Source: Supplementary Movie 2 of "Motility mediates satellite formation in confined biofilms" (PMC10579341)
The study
The authors embed single Escherichia coli cells (K-12 MG1655 background) at low density in a semi-dense hydrogel, let each grow into a three-dimensional colony, and ask how cell-surface structures and gel density affect colony shape and expansion. They also model colony growth on a lattice.

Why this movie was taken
It is one of five time-lapse movies of growing colonies, taken to follow over time what is otherwise seen only in end-point images. Cells carry a plasmid giving IPTG-induced yellow fluorescent protein (YFP, shown yellow), which marks the bacteria. Single panel, wide-field (not confocal) fluorescence with a 20x air objective, so out-of-focus light from a thick colony is included. The methods give one frame every 50 min; 14 frames would span about 11 h. No clock or scale bar is visible in the frames supplied. The strain, medium and gel concentration are not stated for this movie; it is probably the wild-type parent in about 0.3% agarose at 37 °C, but this is unsure.

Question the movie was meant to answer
How do the size, outline and immediate surroundings of a gel-embedded colony change as it grows?

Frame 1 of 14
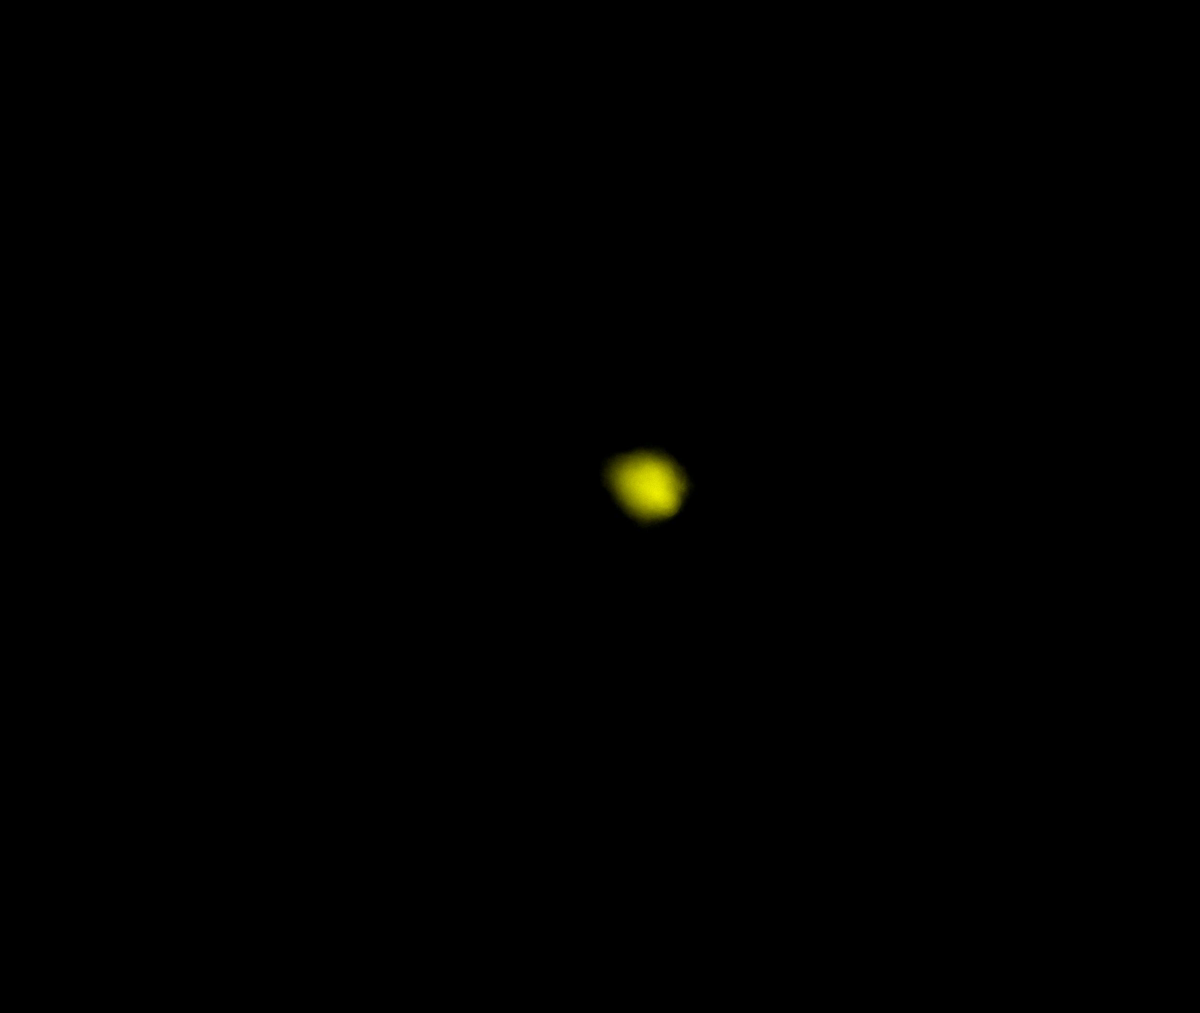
The bacteria here are descendants, presumably, of one E. coli cell trapped in a hydrogel, and they already form a compact three-dimensional colony. Each rod elongates and divides on nutrients diffusing through the gel's water-filled pores, while the polymer mesh holds daughters together. To make room, the growing mass must push the mesh aside, deform or crack it, so colony shape reflects a contest between growth pressure, gel resistance and how cells adhere to or slide past one another. In E. coli, flagella, fimbriae and surface polysaccharides can all influence that contact; flagella could also let cells leave through large enough pores. The movie asks whether the colony swells as one body, roughens, or releases cells into its surroundings.

At this point the colony is well past its first divisions: individual rods cannot be resolved, and the YFP signal is continuous, showing that the population is expressing the plasmid reporter. Its outline is rounded but slightly angular, so expansion has probably not been equal in all directions, perhaps because the gel yields unevenly. The brighter region off centre probably marks a greater depth of cells, though wide-field blur also softens the edge. No YFP-bright cells are detectable in the surrounding gel, so any escape is absent or too dim to see.

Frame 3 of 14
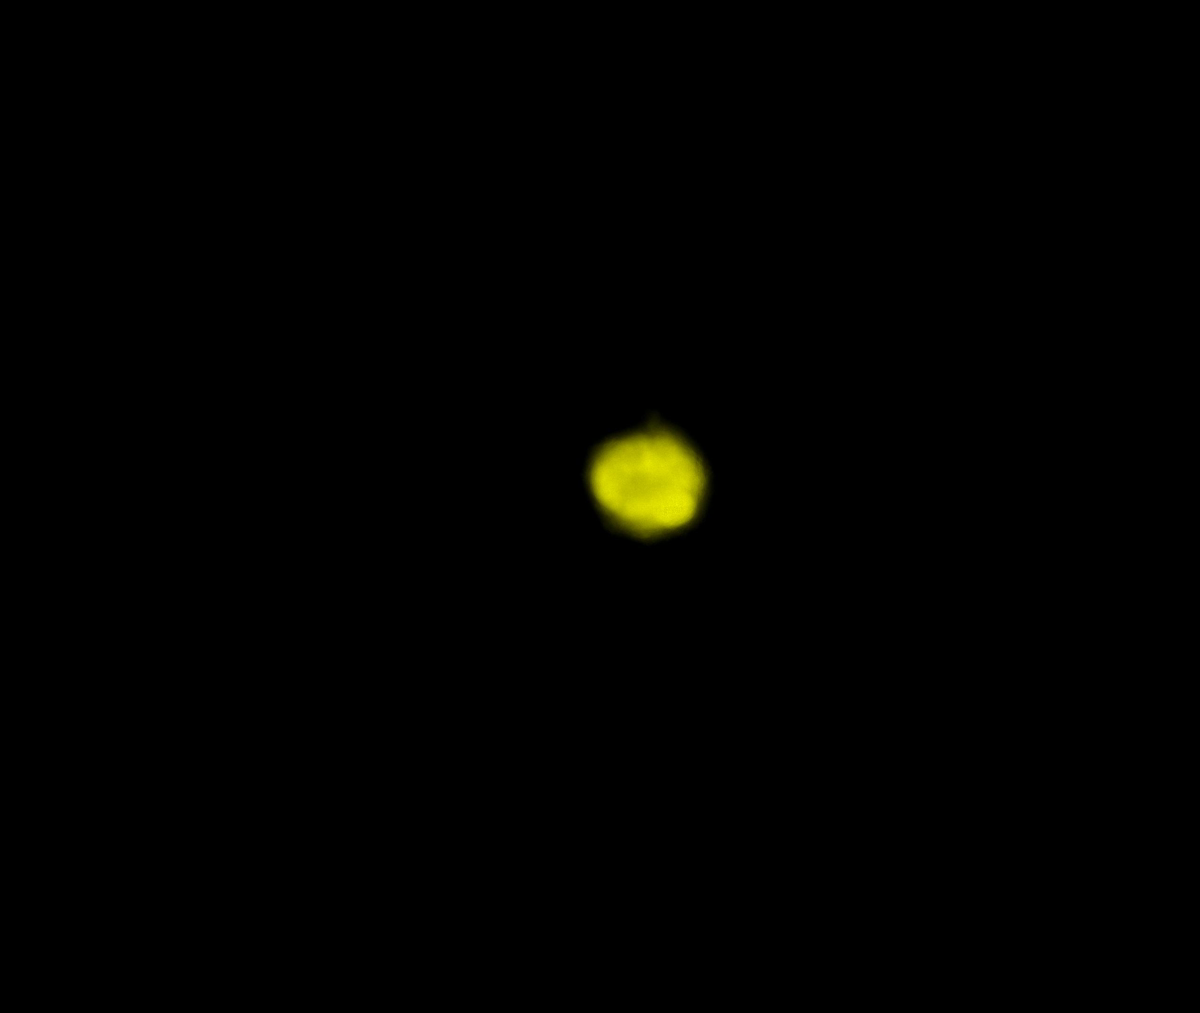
The colony is swelling as one cohesive body: its cells keep dividing and push the gel outward on all sides. Its diameter has risen about 1.6-fold, or roughly fourfold in volume if depth kept pace. At 50 min per frame, that is about one doubling every 50 min, slower than well-fed E. coli at 37 °C, so nutrient or oxygen supply, or gel resistance, may already limit some cells.

The edge now bulges. A faint protrusion, barely visible one frame earlier, extends from one side, probably where cells push into a weak spot or small crack in the mesh; it remains attached, and no separate cells are visible. The bright flank persists as a sharper-edged lobe, so it may be a distinct outgrowth rather than simply deeper cells.

YFP is now slightly dimmer in the middle, whereas a uniformly fluorescent ball should look brightest there. Oxygen-poor inner cells may make or mature less YFP, but focus, light scattering or lobed packing could also explain it.

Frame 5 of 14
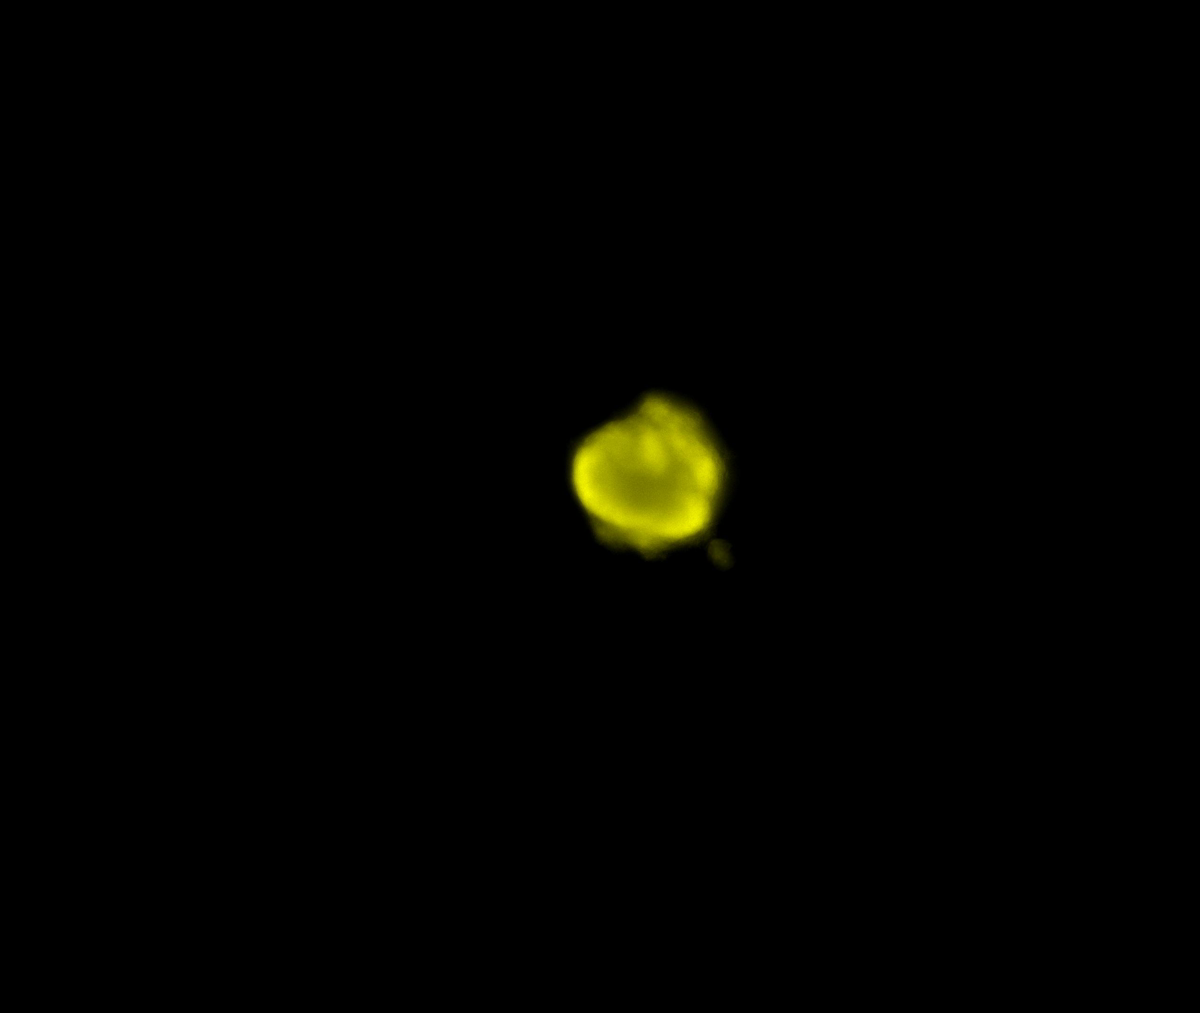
The colony is still expanding as one main body, but its surface is roughening and its surroundings are no longer empty. Its diameter has grown about 1.35-fold, or roughly 2.4-fold in volume if depth kept pace. That is a smaller fold increase than before, yet the front has advanced about as far as over the previous two frames, as expected if most growth is already supplied from the colony surface; no division rate is measured here.

The first protrusion has broadened into a shoulder, and low bumps on the opposite side are clearer, so cells are probably exploiting several weak spots in the gel. The bright flank now joins a nearly continuous rim, weakening my earlier reading of it as a distinct outgrowth.

The centre has dimmed further relative to the rim, fitting YFP synthesis or maturation biased toward better-oxygenated outer cells. Scattering, or a curved, sheet-like colony seen at an angle, could also give this pattern.

Beside that flank, a small, dim body has become detectable within one frame interval, already about a seventh as wide as the colony, too large to have grown from a single cell in 50 min. Cells were therefore probably there earlier but too dim or out of focus to see. Faint YFP spans the gap to the colony, so it could be a cluster seeded by escaped cells or a finger still joined to the colony; its origin was not seen.

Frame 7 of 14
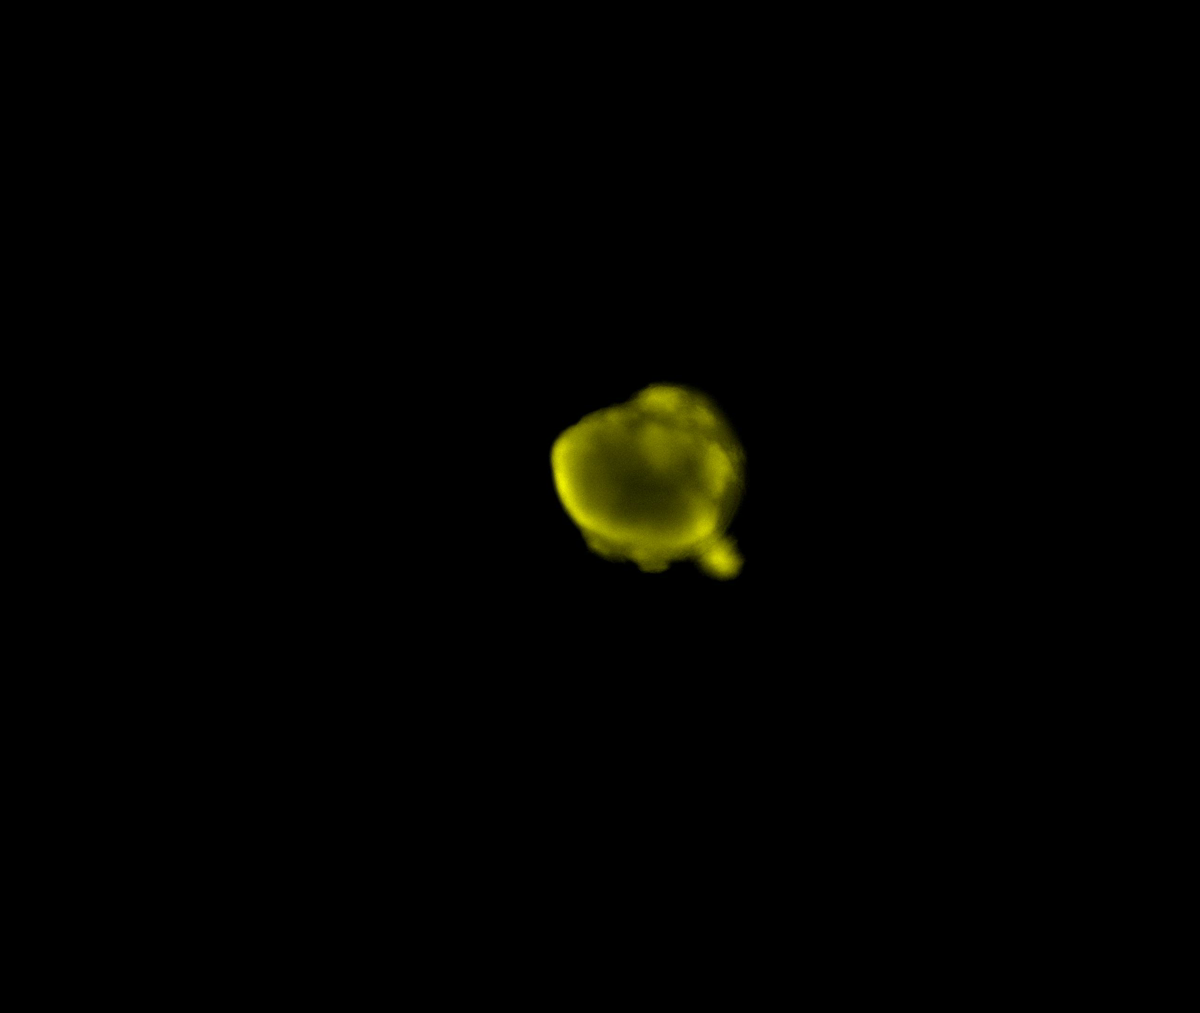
The colony keeps expanding, with its front advancing slightly less far than before: its mean diameter rises about 1.2-fold, or roughly 1.8-fold in volume if depth kept pace. Growth confined to well-supplied outer cells would make the fold increase fall like this, and greater gel resistance could contribute. Expansion is also uneven, with the flanks advancing farther than the first shoulder, which has become a cluster of lobes.

The neighbouring body enlarges and its YFP brightens to rival the rim, while it barely changes position. Its cells are probably multiplying in place, near fresh medium, as the colony front reaches and joins them. This favours a small cluster seeded just outside, but a finger growing into focus remains possible.

YFP from the middle falls further below the rim, to less than half its level. A rounded patch within the dim middle stays brighter, so the pattern is not a simple shell; that patch may be a lobe lying above or below focus. Because each frame appears to be scaled to its own brightest region, the contrast could come from outer cells and the new cluster brightening as well as from inner cells losing signal. Poor YFP maturation, dilution by growth, quenching by fermentation acids, light loss through dense cells or a hollowing shape all remain possible.

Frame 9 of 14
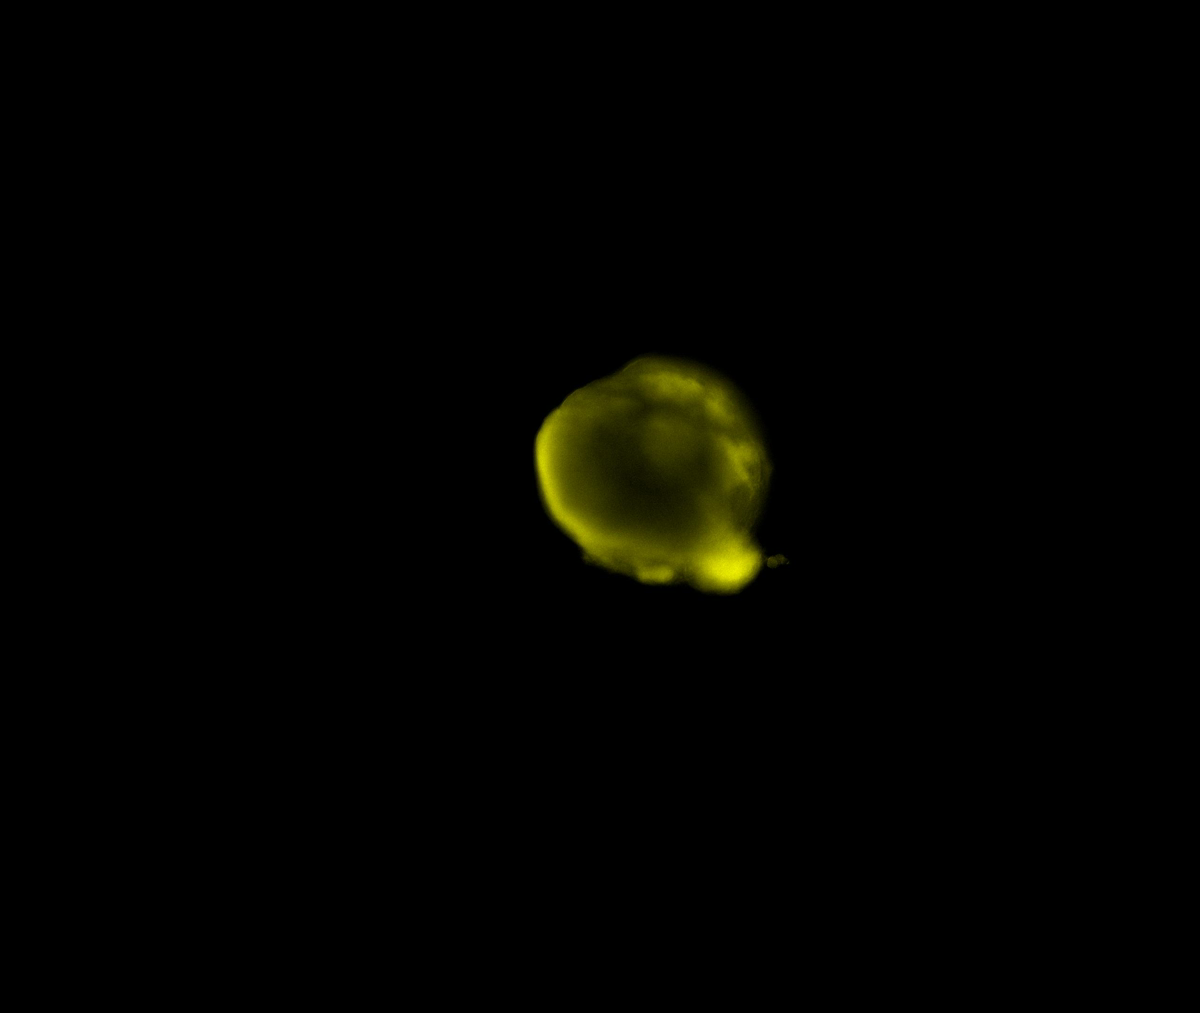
The colony keeps expanding, again about 1.2-fold in diameter. Its front has advanced by a roughly similar distance in each two-frame interval so far. Constant advance is expected when growth is confined to an outer layer of fixed depth, though nothing here measures division directly. In E. coli colonies on agar surfaces, steady spreading has instead been attributed to mechanical constraints that keep the fast-growing edge at constant width [PMC12106844], so nutrient limitation cannot be read from the steady advance alone.

The neighbouring cluster widens about 1.8-fold, outgrowing the main body in relative terms, and is now the brightest YFP source. It has broadly fused with the colony front. Its cells probably meet fresh medium on the outer side, with few starved cells inside yet.

Just beyond it, a short row of tiny rounded bodies has become detectable within one frame interval. They may be small groups that escaped by swimming or being squeezed along a gel crack, then multiplied until visible; a finger entering focus could look similar.

Elsewhere the lobes are merging into a smoother outline as growth fills the notches between them. The middle dims further relative to the rim and then levels off, with the same causes still open.

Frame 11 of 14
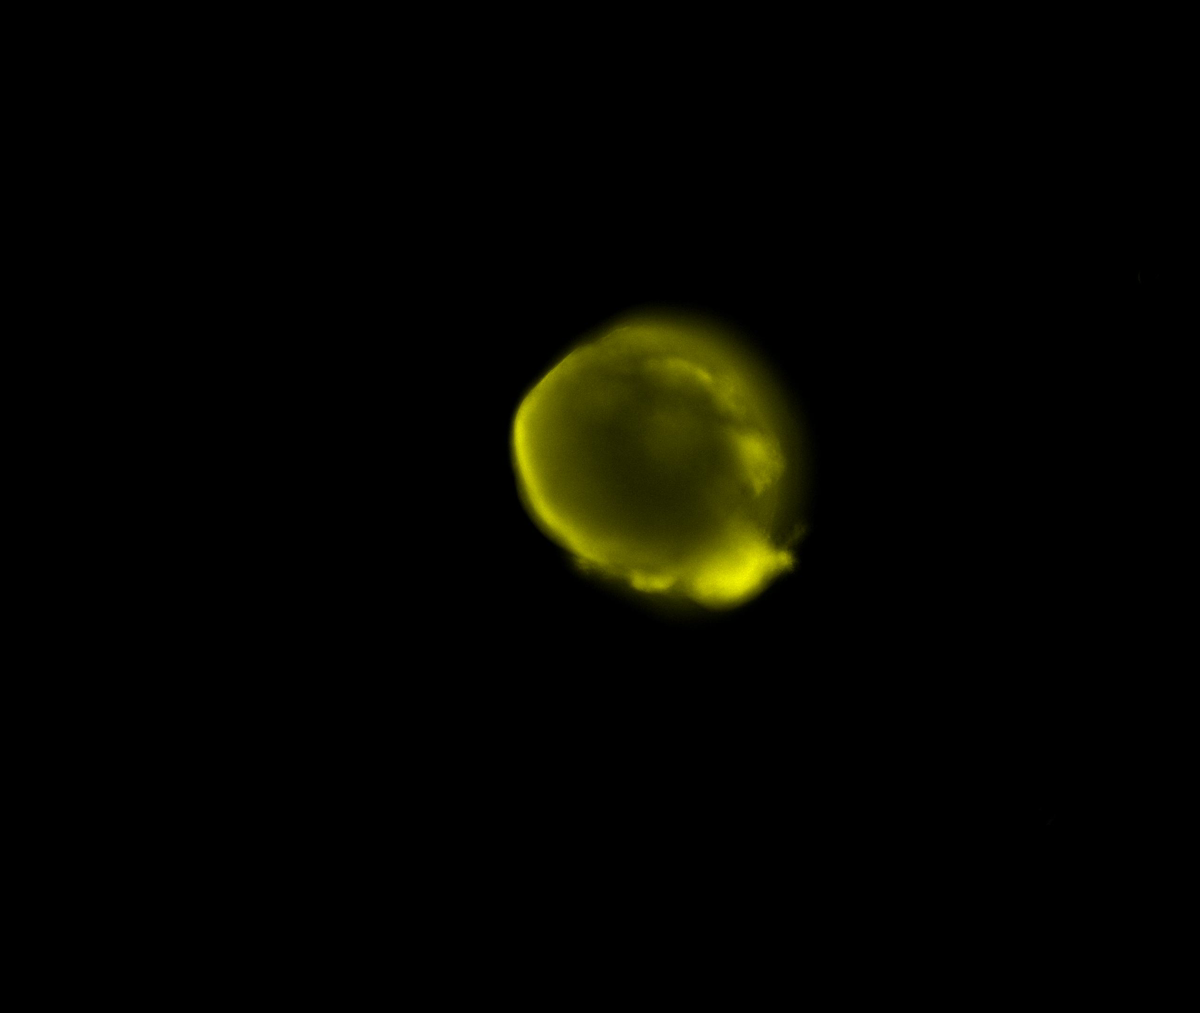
The colony is still swelling as one body, about 1.25-fold in diameter or roughly twofold in volume if depth kept pace. Its front shows no sign of slowing, but the advance is strongly lopsided: the side carrying the first shoulder and the adjoining flank moves about three times as far as the margin with the low bumps. Cells probably above or below the focal plane now form a soft margin on that faster side, beyond the old bright patches, which move little. Growth at other depths is therefore probably overtaking those lobes and rounding the outline, although blur makes the exact gain uncertain.

The row of tiny bodies brightens and joins the neighbouring cluster, while its tip hardly advances. This fits cells multiplying in place as the larger mass reaches them, repeating the cluster's own history. A faint new strand beside them may mark another gel crack filling with cells; active swimming is not shown.

The middle is slightly brighter relative to the rim, by a similar amount across most of the interior. Out-of-focus light from cells above and below could add such a veil, but so could a change in display black level; recovery of YFP in the core is not shown.

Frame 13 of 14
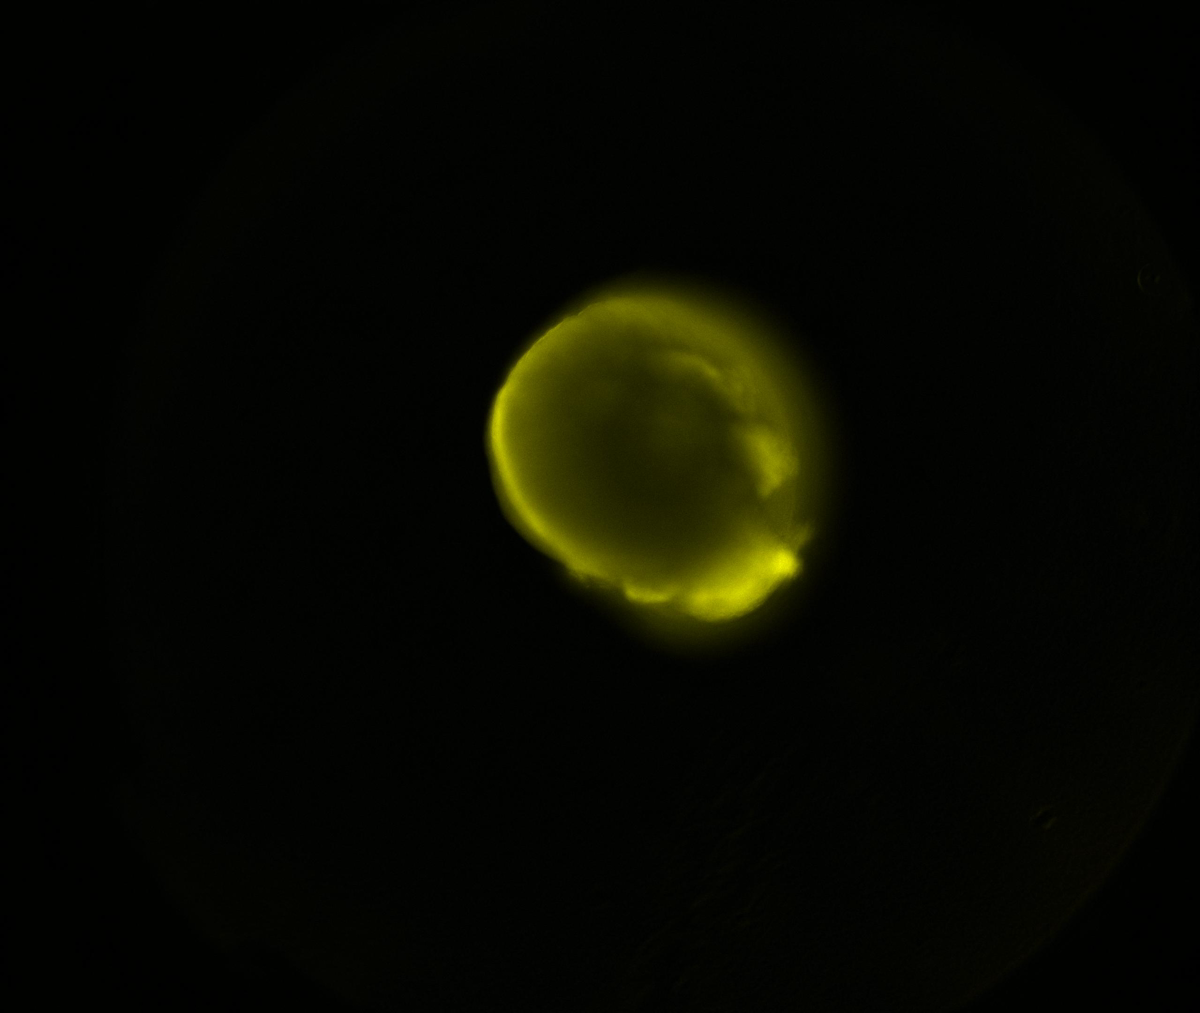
The colony is still swelling as one body: its cells have pushed the front outward about 1.15- to 1.2-fold in diameter, or roughly 1.6-fold in volume if depth kept pace. A flattened facet opposite the neighbouring cluster has rounded, and the notch beside the former row of tiny bodies has largely filled, probably because growth pressure pushes cells into the remaining gaps.

That row is now one compact knob, which has overtaken the cluster as the strongest YFP source while its tip advances less than half as far as the colony front on average. Its cells have probably multiplied in place in fresh medium. The strand beside it persists with little elongation, and the soft margin from other depths now extends past both, so the colony is probably engulfing these outposts faster than they spread. No new YFP-bright group is evident farther out.

The middle looks much darker one frame earlier and then recovers by a similar amount across the whole interior, while the faint gel background becomes visible. That is probably a change in display level rather than YFP lost and regained. It would also make the front seem to pause and then jump, so only its advance over both frames is reliable. The rim-to-centre contrast persists, with its cause unresolved.

